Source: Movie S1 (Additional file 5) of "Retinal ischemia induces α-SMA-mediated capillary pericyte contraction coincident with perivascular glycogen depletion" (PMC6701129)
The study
The authors block the central retinal artery of anaesthetised mice, in some cases reopen it, and examine the retinal vessels and the contractile cells on their walls, both in the living eye and in dissected retinas.

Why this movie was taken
It is the baseline recording of larger vessels, made before any occlusion, for comparison with later recordings. The mouse is NG2-DsRed, and two large arterioles are filmed in vivo by adaptive optics scanning light ophthalmoscopy. Red is DsRed in smooth muscle cells of the arteriole wall; it is a sum of 1000 registered frames, so it is a fixed backdrop rather than a live signal. Green is a pseudo-coloured blood flow signal, computed from motion contrast made by moving erythrocytes in near-infrared light; it is not a dye. There is a single merged panel. Images were acquired at 25 frames per second; the movie's playback speed is not stated and no clock is printed. Scale bar 10 µm.

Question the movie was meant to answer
Under normal conditions, what does the blood flow signal look like over time in large arterioles, and where does it lie relative to the labelled wall cells?

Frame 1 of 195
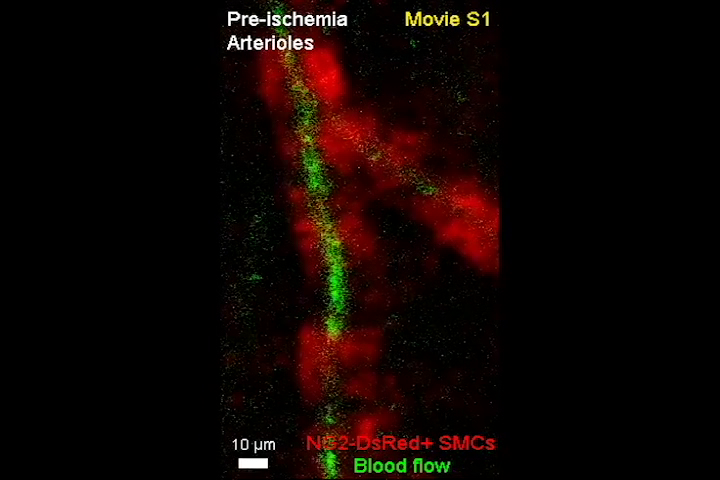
These are two retinal arterioles in a living mouse, supplied by the central retinal artery: one long vessel and another that meets it at an apparent branch point. Smooth muscle cells wrap arteriole walls, and their tone sets lumen diameter. Because resistance rises steeply as a vessel narrows, small contractions can strongly change the flow reaching the capillaries. NG2-DsRed marks these cells here, as patches flanking both vessels, but this averaged backdrop cannot show them contracting. The study will later block the supplying artery and sometimes reopen it, asking how flow and the contractile cells respond; this recording sets the unoccluded reference.

At this moment erythrocytes are moving through the long arteriole, since motion contrast forms a column along its axis, between the labelled walls. The column is only about 5 µm wide, whereas the labelled walls beside the upper patch lie about 20 µm apart. A cell-free plasma layer is probably too thin to explain this alone: in another mouse retinal arteriole, erythrocyte motion contrast spanned 24.8 µm of a 25.6 µm plasma-dye lumen (PMC6516827). Weak detection of slower or out-of-focus cells near the wall is more likely, or a lumen much narrower than the labelled span. The signal is strong in some stretches and weak between them, which could reflect uneven erythrocyte spacing, momentary speed or focal depth. The branch carries only a faint signal along its axis, so its flow cannot yet be ranked against the main vessel. One frame also cannot give flow direction or pulsation.

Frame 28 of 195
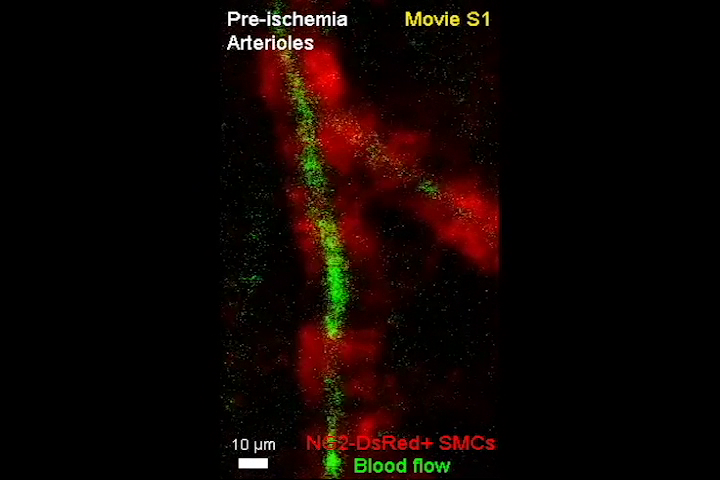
Erythrocytes keep moving through the long arteriole, with no sign of interruption. The motion-contrast column stays on the axis between the DsRed-labelled walls, and its width shows no sustained change, so there is no evidence here of altered perfusion.

The strong and weak stretches hold nearly the same positions, including the abrupt drop where the column enters the lower smooth muscle patch. Passing clusters of erythrocytes should carry such a pattern along the vessel, so uneven spacing looks unlikely as its main cause. Local differences in focal depth or in the optics of the wall are more probable. The weak signal within the patch does not mean that flow stops there: a faint axial trace runs through it, and erythrocyte contrast is strong again beyond it, at the lower end of the visible vessel.

The branch keeps its faint axial signal. Small brightness changes in both vessels come and go without a clear pulse. In other mouse retinas, mean erythrocyte velocity ranges from 0.5 to 23 mm/s across all vessel sizes (PMC6516827), probably too fast in arterioles to follow individually at 25 frames per second.

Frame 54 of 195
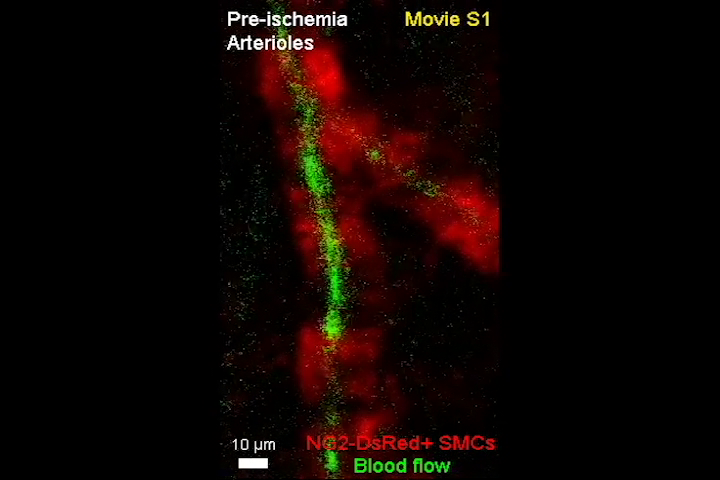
Both arterioles stay perfused, and no lasting change in flow appears. Erythrocyte motion still fills the axis of the long vessel, and the signal still drops sharply at the edge of the lower smooth muscle patch. The weak stretch just below the branch point fills around frame 44 almost to the level of its neighbours, fades and partly fills again, so its present strength is a fluctuation rather than a rise in flow.

The branch also has a fixed pattern: its brighter spots recur at about the same places along its axis, as local optics or focal depth would produce, while erythrocytes carried along would shift.

The flicker could come from changing erythrocyte number or speed, small eye movements, or the heartbeat. Each image is held for one to three movie frames, so the movie cannot be read frame by frame as time. In anaesthetised mice the heart beats about three to eight times per second, depending on the anaesthetic (PMC6516827, PMC4858227); at the acquired 25 frames per second a beat would span only a few images. The lack of an obvious pulse so far therefore does not argue against pulsatile flow.

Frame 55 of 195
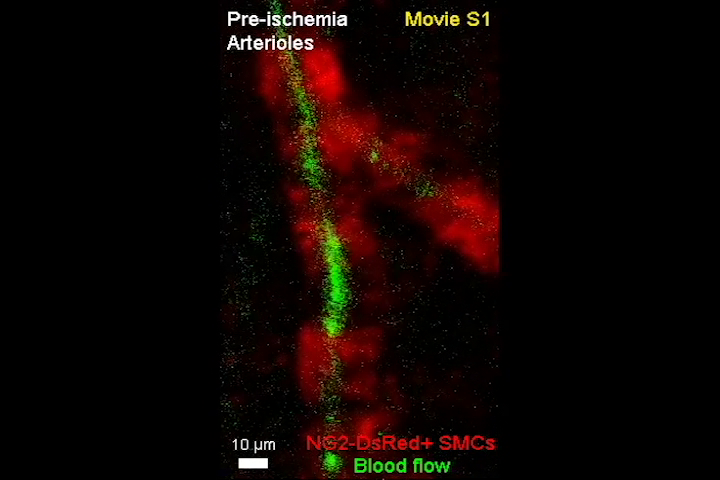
Blood keeps flowing through both arterioles, but the motion contrast in the long vessel redistributes within a single frame: it weakens below the branch point and strengthens in the stretch leading to the lower smooth muscle patch. With no side branch visible between these stretches, this opposite change is unlikely to mean that flow fell in one and rose in the other. More probably, the erythrocytes differ in number, spacing or alignment as they pass. The scanning beam also samples different levels of the vessel at slightly different times, which could add to the effect.

It is tempting to see one cluster moving downward, but the lower stretch already carried signal, and a single frame pair cannot establish direction.

I earlier leaned on fixed optics to explain the strong and weak stretches; that still suits the unchanged sharp drop at the lower patch and the branch's recurring spots, but not this shift. The brighter stretch is no evidence of dilation, since the wall image is static.

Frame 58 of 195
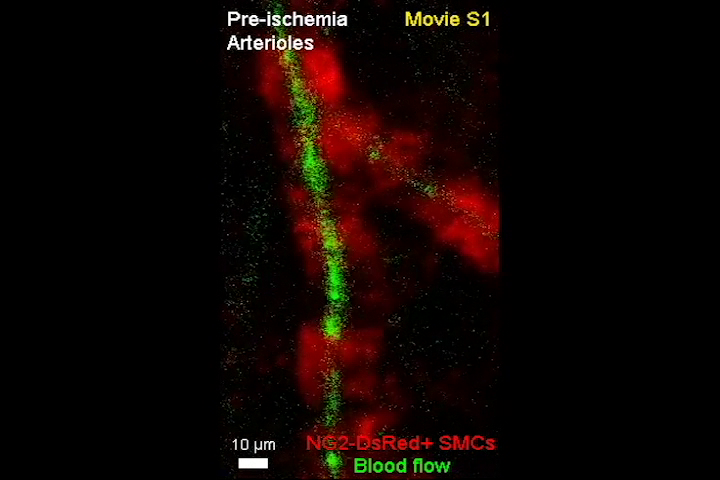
Erythrocyte flow continues through both arterioles, and the redistribution at frame 55 does not persist. The upper part of the long vessel and its weak stretch below the branch point regain motion contrast, while the bright lower stretch becomes patchier and narrower. Contrast also rises slightly within the lower smooth muscle patch, although the sharp drop at its edge remains. The branch shows a fine axial trace farther along. This probably reflects a different set of erythrocytes passing, rather than constriction or a lasting flow change.

The unchanged signal before this step is not a pause in flow: even the background speckle is identical, so one image was held for three movie frames. If successive distinct images are 40 ms apart, erythrocytes moving several millimetres per second would cross much or all of the roughly 160 µm field between them, so bright patches cannot be tracked as the same cells.

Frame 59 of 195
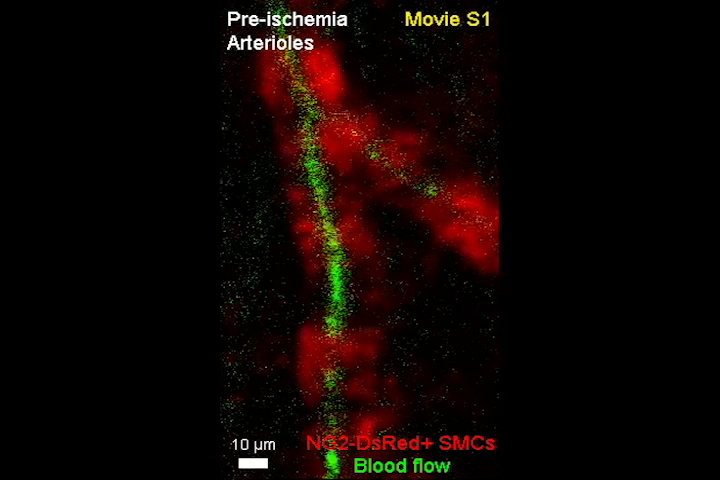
Both arterioles stay perfused, and the long vessel has already changed its motion-contrast pattern again. The two swellings near and below the branch point fade into a thinner, patchier column, the weak gap beneath them partly fills, and the stretch above the lower smooth muscle patch becomes more continuous. A different arrangement of erythrocytes probably now occupies the lumen. Constriction is an unlikely explanation, because smooth muscle generally changes vessel diameter over seconds, not between adjacent images; the outline of the signal is not the lumen wall.

The sharp drop at the patch edge and the branch's two brighter spots persist, again favouring local optics or focal depth for those features. Faint contrast between the spots and back toward the long vessel makes a true, perfused junction more plausible, but does not show flow direction.

This image arrived after just one movie frame, whereas the one at frame 55 was held for three. Because the real interval between images is not stated, flicker timing cannot be converted into a heart rate.

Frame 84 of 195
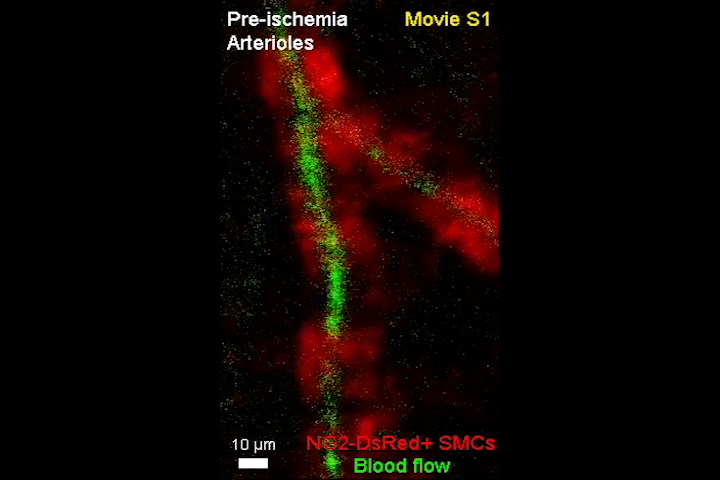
Erythrocytes keep both arterioles perfused throughout this interval, and flow shows no lasting rise, fall or stop. In the long vessel, motion contrast below the branch point thins, broadens and thins again. The gap beneath it weakens and refills more than once, and at frame 78 almost loses its signal while the stretch above the lower smooth muscle patch stays strong. Blood cannot stop in one short unbranched stretch and flow on beyond it, so this is most likely a lapse in detection. The fuller column now is therefore one state of a recurring fluctuation, probably set by changing erythrocyte number, speed or arrangement. The strong stretch and its sharp end at the lower smooth muscle patch stay put, so a fixed local sensitivity probably overlies this changing cell traffic.

The branch now carries a fine axial trace between its DsRed-labelled walls to the edge of the field. A similar trace has come and gone before, so this is not a newly opened vessel; it suggests a perfused lumen along the visible length, only intermittently detected.

The column's half-maximum width has varied by a few micrometres around 5–6 µm, and it marks detectable erythrocyte motion, not lumen diameter.

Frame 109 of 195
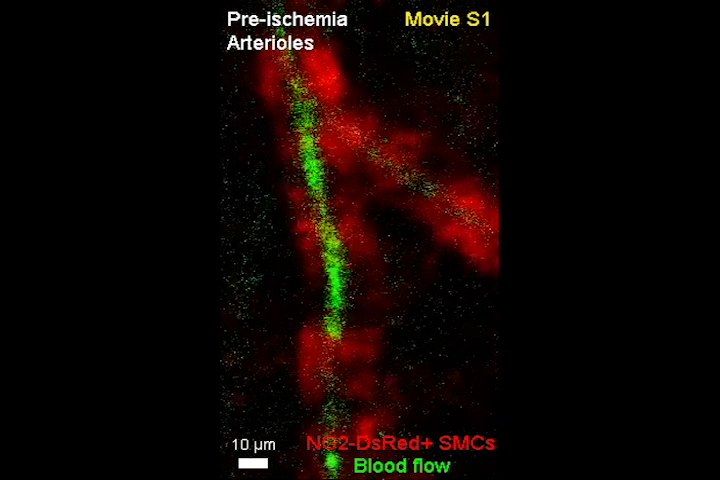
Both arterioles stay perfused, with no lasting change in flow. From about frame 92 to 107 motion contrast is weak in the short gap below the branch point of the long vessel, thinnest around frames 95–97, while erythrocytes still give strong signal above and below it. The loss is shallower than at frame 78, and a thin axial signal remains several times stronger than in the adjoining wall. The gap has partly refilled now, another swing of the recurring fluctuation rather than a recovery of flow.

The recurrence of this dropout in the same stretch suggests that erythrocyte contrast is marginal there, perhaps because the lumen leaves the focal plane or wall cells scatter light, so small changes in passing cells can lose it. For comparison with occlusion, a brief local gap should therefore not count as blockage; simultaneous loss along the whole vessel would be stronger evidence.

The branch trace is unusually complete at frames 89–91, linking its two bright spots and running to the edge of the field, and then breaks up again. One moving column of erythrocytes thus occupies its visible length between the labelled walls, though it is detected only in part most of the time.

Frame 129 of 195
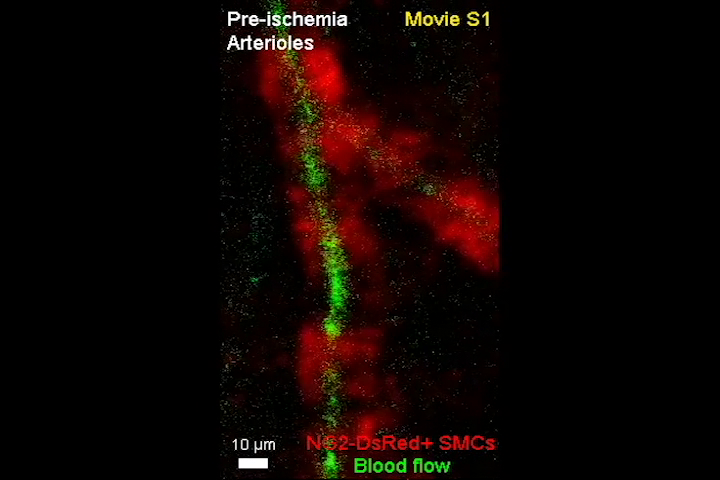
Both arterioles stay perfused, and flow shows no lasting change. In the long vessel, erythrocyte contrast in the gap below the branch point weakens near frame 116, fills around frame 122 into an unbroken column down to the lower smooth muscle patch, then weakens again. That continuous column supports one open lumen through the gap, with the dropouts being lapses in detection.

The current dimming near and below the branch point is not a fall in flow along the whole vessel, since erythrocytes still give strong signal above the lower patch and somewhat more within it.

The branch's outer bright spot is strong from about frame 115 to 123, dims at frame 124 and returns in the next image, all without moving, so passing erythrocytes probably modulate a fixed site of good detection. It is bright both when the long vessel's gap is weak and when it is full, so a single shared cause, such as the heartbeat or a whole-field focus shift, does not easily explain both fluctuations; local cell traffic probably contributes.

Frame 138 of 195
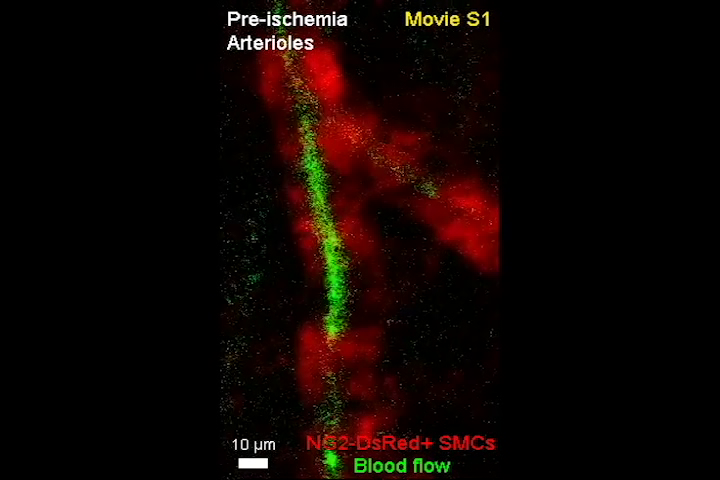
Both arterioles stay perfused, and flow again shows no lasting change. In the long vessel, the gap below the branch point stays mostly weak, with one partial refill at frame 134, while erythrocyte contrast builds just above it. In the latest image the gap fills abruptly, giving one continuous column from near the branch point to the lower smooth muscle patch. Contrast drops at the same time beside the upper smooth muscle patch and the branch point and stays low within the lower patch, so this is not a rise in flow along the whole vessel. The faint background in the vessel-free tissue at the upper level dims too, so a slight focus or eye movement probably explains part of the loss there; a new arrangement or speed of passing erythrocytes probably fills the gap.

The gap now gives signal approaching that of its neighbours, so fixed poor detection cannot be the whole explanation for its dropouts. The sharp drop at the lower patch edge, by contrast, has persisted and still suits local optics.

The branch's outer spot brightens before the gap fills and then weakens somewhat as it does, without moving, again suggesting that the two vessels fluctuate partly independently.

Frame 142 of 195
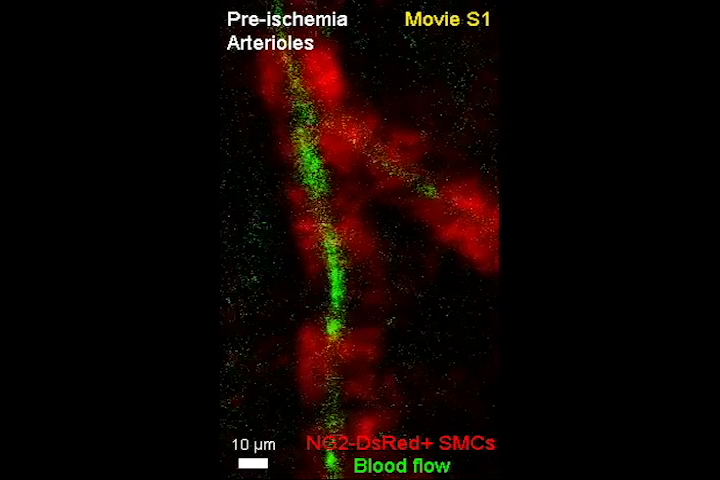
Erythrocytes keep both arterioles perfused, and the continuous column seen at frame 138 proves brief. By the next frame, motion contrast has dropped again in the gap below the branch point while strengthening beside the branch point. The vessel-free tissue at that level brightens too, so part of the gain there is probably focus or eye movement rather than more flow. That image is held for three frames. Then the gap weakens further, the stretch above it broadens, and the one below thins to a narrow core ending in a bright bead above the lower smooth muscle patch. Such opposite changes along one vessel again suggest a different arrangement of passing erythrocytes, not a change in lumen diameter.

Because the gap reopens at the same site, local optics and changing cell traffic probably act together there.

The branch's outer spot is drawn out along the axis as the gap first fades, and gathers into a compact, brighter spot when it fades further. This gives no sign that blood is being diverted between the vessels, since the branch signal changes little overall.

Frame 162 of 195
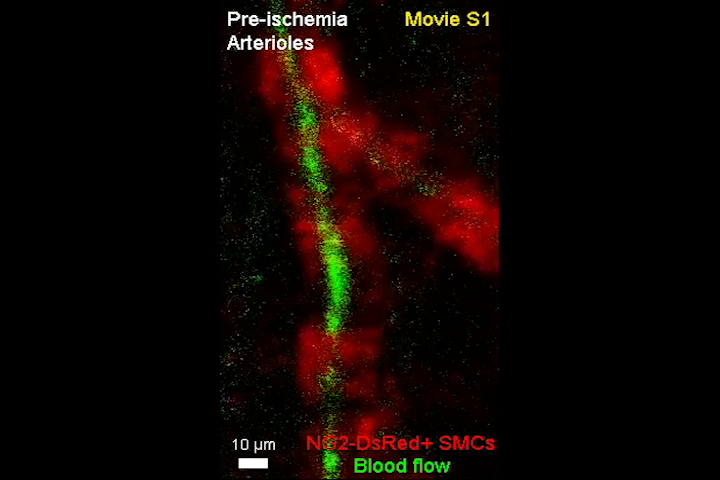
Erythrocytes keep both arterioles perfused, with no lasting change in flow. At frame 144 erythrocyte contrast briefly about doubles inside the lower smooth muscle patch, carrying the axial trace past its edge. In the next image the gap below the branch point almost loses its signal while strong contrast remains on both sides. Blood therefore passes through the patch, and the gap is again a lapse in detection. Above the lower patch, the motion-contrast column thins around frame 145 and then fills unevenly, ending broad now. The bead at its lower end has merged into this column, so it was a passing pattern and not a narrowing of the lumen.

It is tempting to read this alternation as the heartbeat. A pressure pulse would cross this short field almost instantly, but the beam scans it over up to about 40 ms, a sizeable part of a mouse heartbeat, so a pulse need not brighten the whole vessel together. The narrower stretch below the branch point and the broader lower one therefore neither show nor exclude pulsation. Changing erythrocyte number or arrangement probably contributes.

The gap partly refills twice. The branch's outer spot is faint with the gap weak (frame 155) and also with it partly filled (now), but bright at frame 159, so the vessels still show no fixed relationship.

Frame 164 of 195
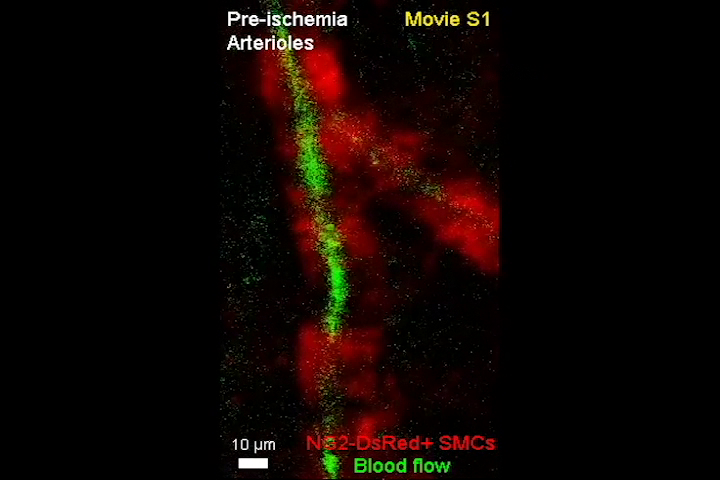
Both arterioles stay perfused, and the long vessel's pattern reverses in one step after a held image. Erythrocyte contrast now joins the two separate swellings beside and below the branch point into one broad column, and strengthens beside the upper smooth muscle patch, while the stretch above the lower patch thins. Smooth muscle could hardly dilate one stretch and constrict the next this fast, so a new arrangement or speed of passing erythrocytes is more likely. A slight focus shift along a tilted vessel could also give opposite changes, and pulsation may contribute, because the beam reaches the two stretches at different moments of a heartbeat.

The gap and the drop at the lower patch edge persist. The branch's outer spot extends into a fine axial trace, as it has before.

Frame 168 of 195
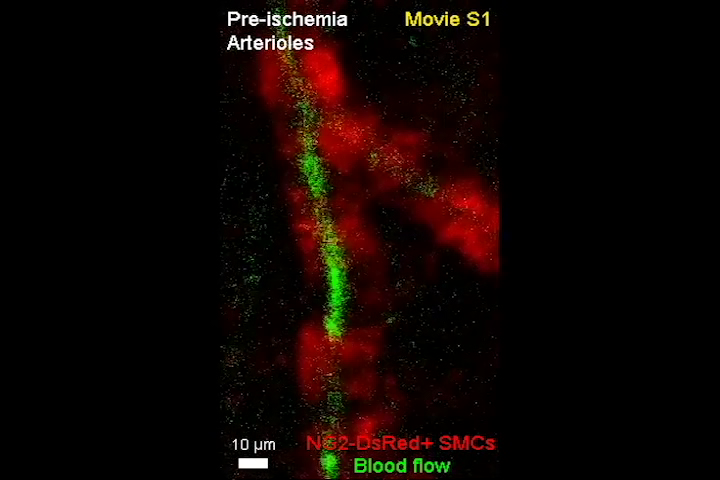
Erythrocytes keep both arterioles perfused, and the fuller column noted below the branch point at frame 164 does not last. In the next image, held for three frames, motion contrast weakens above the lower smooth muscle patch while the branch's outer spot brightens in place. Then both changes reverse: the lower stretch becomes strong and continuous to the patch edge, the branch spot fades, and the long vessel loses contrast beside the upper patch and the branch point.

Upper long vessel and branch thus dim together as the lower stretch brightens. The vessel-free tissue at the upper level brightens and dims with the branch spot, which erythrocyte traffic cannot explain. A small eye movement or focus shift, sampled at about the same moment where the beam crosses both vessels, therefore probably contributes to the shared part; different passing erythrocytes or a pulse may add to it. Joint brightening of the two vessels is thus not by itself evidence of a joint change in flow. The gap and sharp drop at the lower patch persist.

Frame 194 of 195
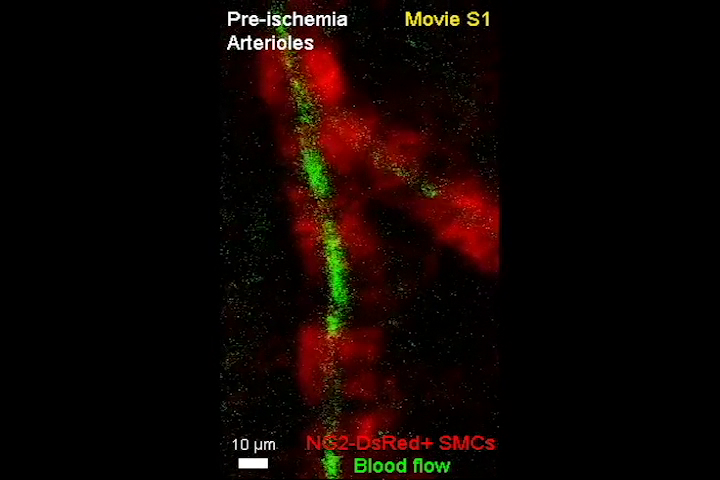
Erythrocytes keep both arterioles perfused to the end of the recording, with only the familiar fluctuation. In the long vessel, the gap below the branch point fills at frame 172 and then nearly loses its signal from about frame 178 to 184, over several successive images, before partly refilling at frame 185; it is weak again now. Motion contrast stays strong on both sides throughout, so even this longer dropout is a failure of detection and not a stop in flow. Around frames 185–188 a thin axial trace runs on through the lower smooth muscle patch, supporting continuous flow past the sharp drop at its edge.

At frame 181 the branch's outer spot and the stretch above the lower patch are both strong, so the opposite changes at frame 168 are not a consistent relationship. Pulsation remains possible, but no single step here separates it from changing erythrocyte traffic, focus or eye movement.

The baseline is therefore sustained flow along the axis, inside the DsRed-labelled walls, with local signal that flickers. The static wall image leaves muscle tone untested, and signal strength should not be read as flow rate.

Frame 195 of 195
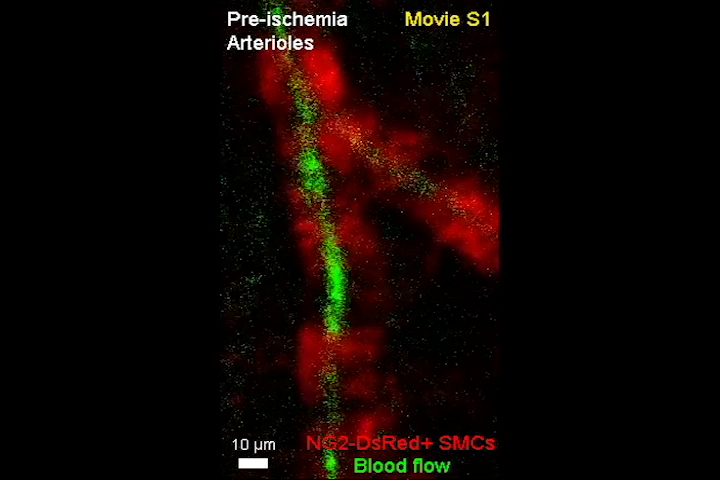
Erythrocytes are still moving through both arterioles in the last image, and the familiar fluctuation gives no sign of a lasting flow change. In the long vessel, a thin axial trace again bridges the gap that was faint one frame earlier, while the swelling above it becomes patchier. The bead above the lower smooth muscle patch merges into a continuous column that still drops sharply at the patch edge. Refilling within one frame fits a lapse in detection, as a new set of erythrocytes passes or focus shifts slightly, better than a vessel closing and reopening.

The branch's compact outer spot gives way to a more diffuse trace running back toward the junction and faintly outward between the DsRed-labelled walls. This supports a perfused lumen joining the long vessel, although direction remains unknown. The vessel-free tissue at the upper level also brightens in this step, so a focus or eye movement may explain part of the fuller branch trace; it is not evidence of a shared pulse.

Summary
Two mouse retinal arterioles carry blood past smooth muscle cells whose tone sets lumen diameter and therefore resistance. Erythrocytes kept the long arteriole perfused from frame 1 to frame 195, with no vessel-wide stop or lasting change. Their motion contrast formed an axial column about 5–6 µm wide at half-maximum (range about 4–9 µm between images), between DsRed-labelled walls about 20 µm apart. The arteriole joining it at an apparent branch point carried a fainter, intermittent axial trace, most complete at frames 89–91.

The signal flickered locally, most strongly in the gap below the branch point. The gap nearly lost contrast at frames 78, 145 and 178–184, and filled at frames 44, 122 and 138. Even then its signal stayed several times above that of tissue, and contrast persisted on both sides, so these were probably lapses in detection. The sharp drop at the lower smooth muscle patch persisted throughout, but a weak trace continued through it and signal was strong again beyond.

A weak rhythm does run through the recording, one cycle in about 3.2 distinct images. The upper long vessel and the branch share it in phase, but so does vessel-free tissue at the same level, and it is not detectable in the lower stretch. It is therefore probably at least partly movement of the retina, perhaps driven by heartbeat or breathing, and not proof of pulsatile flow. Images were held for one to three movie frames and the true interval is unknown, so it gives no heart rate. The wall image is static, so muscle tone was not observed.

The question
Under baseline conditions, the blood flow signal is sustained but uneven and flickering, and it lies along the vessel axis, flanked by the labelled smooth muscle cells. The movie answers the location clearly for the long arteriole (frames 1, 58, 122, 138 and 195). For the other arteriole the answer is weaker, because its trace is faint; frames 84, 89 and 195 show it best. The time course is answered partly: persistence is clear, but speed, direction, flow pulsation and flow rate are not measurable. The study's movie of non-reperfused microvessels shows no vessel-shaped signal, which supports reading the column as moving blood. The column cannot by itself give lumen diameter, and a local gap should not count as occlusion.

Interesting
1. Erythrocyte contrast occupies only about a quarter of the span between labelled walls. A plasma layer is unlikely to explain this alone, since motion contrast nearly filled the lumen in another mouse retinal arteriole (PMC6516827). Limited depth of focus, poor detection of cells near the wall, or a lumen much narrower than the labelled span are better candidates. The narrowness is certain, its cause is not. A plasma dye with labelled erythrocytes, imaged through focus, would separate these.

2. Contrast drops at the edge of the lower smooth muscle patch in every image, to about a quarter of its strength just above. Its return beyond the patch argues against lost flow. Local optics or a depth change is most likely; a standing constriction is possible but weakly supported. A focus series with a plasma dye, before and after a vasodilator, would test this.

3. The two vessels' signals vary partly together, and so does vessel-free tissue beside them. The part shared with tissue is unlikely to be flow; whether the small remainder is a true pulse is open. Fast line scans across each vessel with a simultaneous pulse recording would decide.

4. The joining arteriole gives weaker signal throughout. It could carry fewer erythrocytes, as uneven partitioning at branch points produces in model networks (PMC6941945), or have slower flow, but its depth or orientation to the scan could equally explain it. My confidence in a biological cause is low. Line scans of erythrocyte speed and counts in both vessels, repeated with the scan rotated, would help.

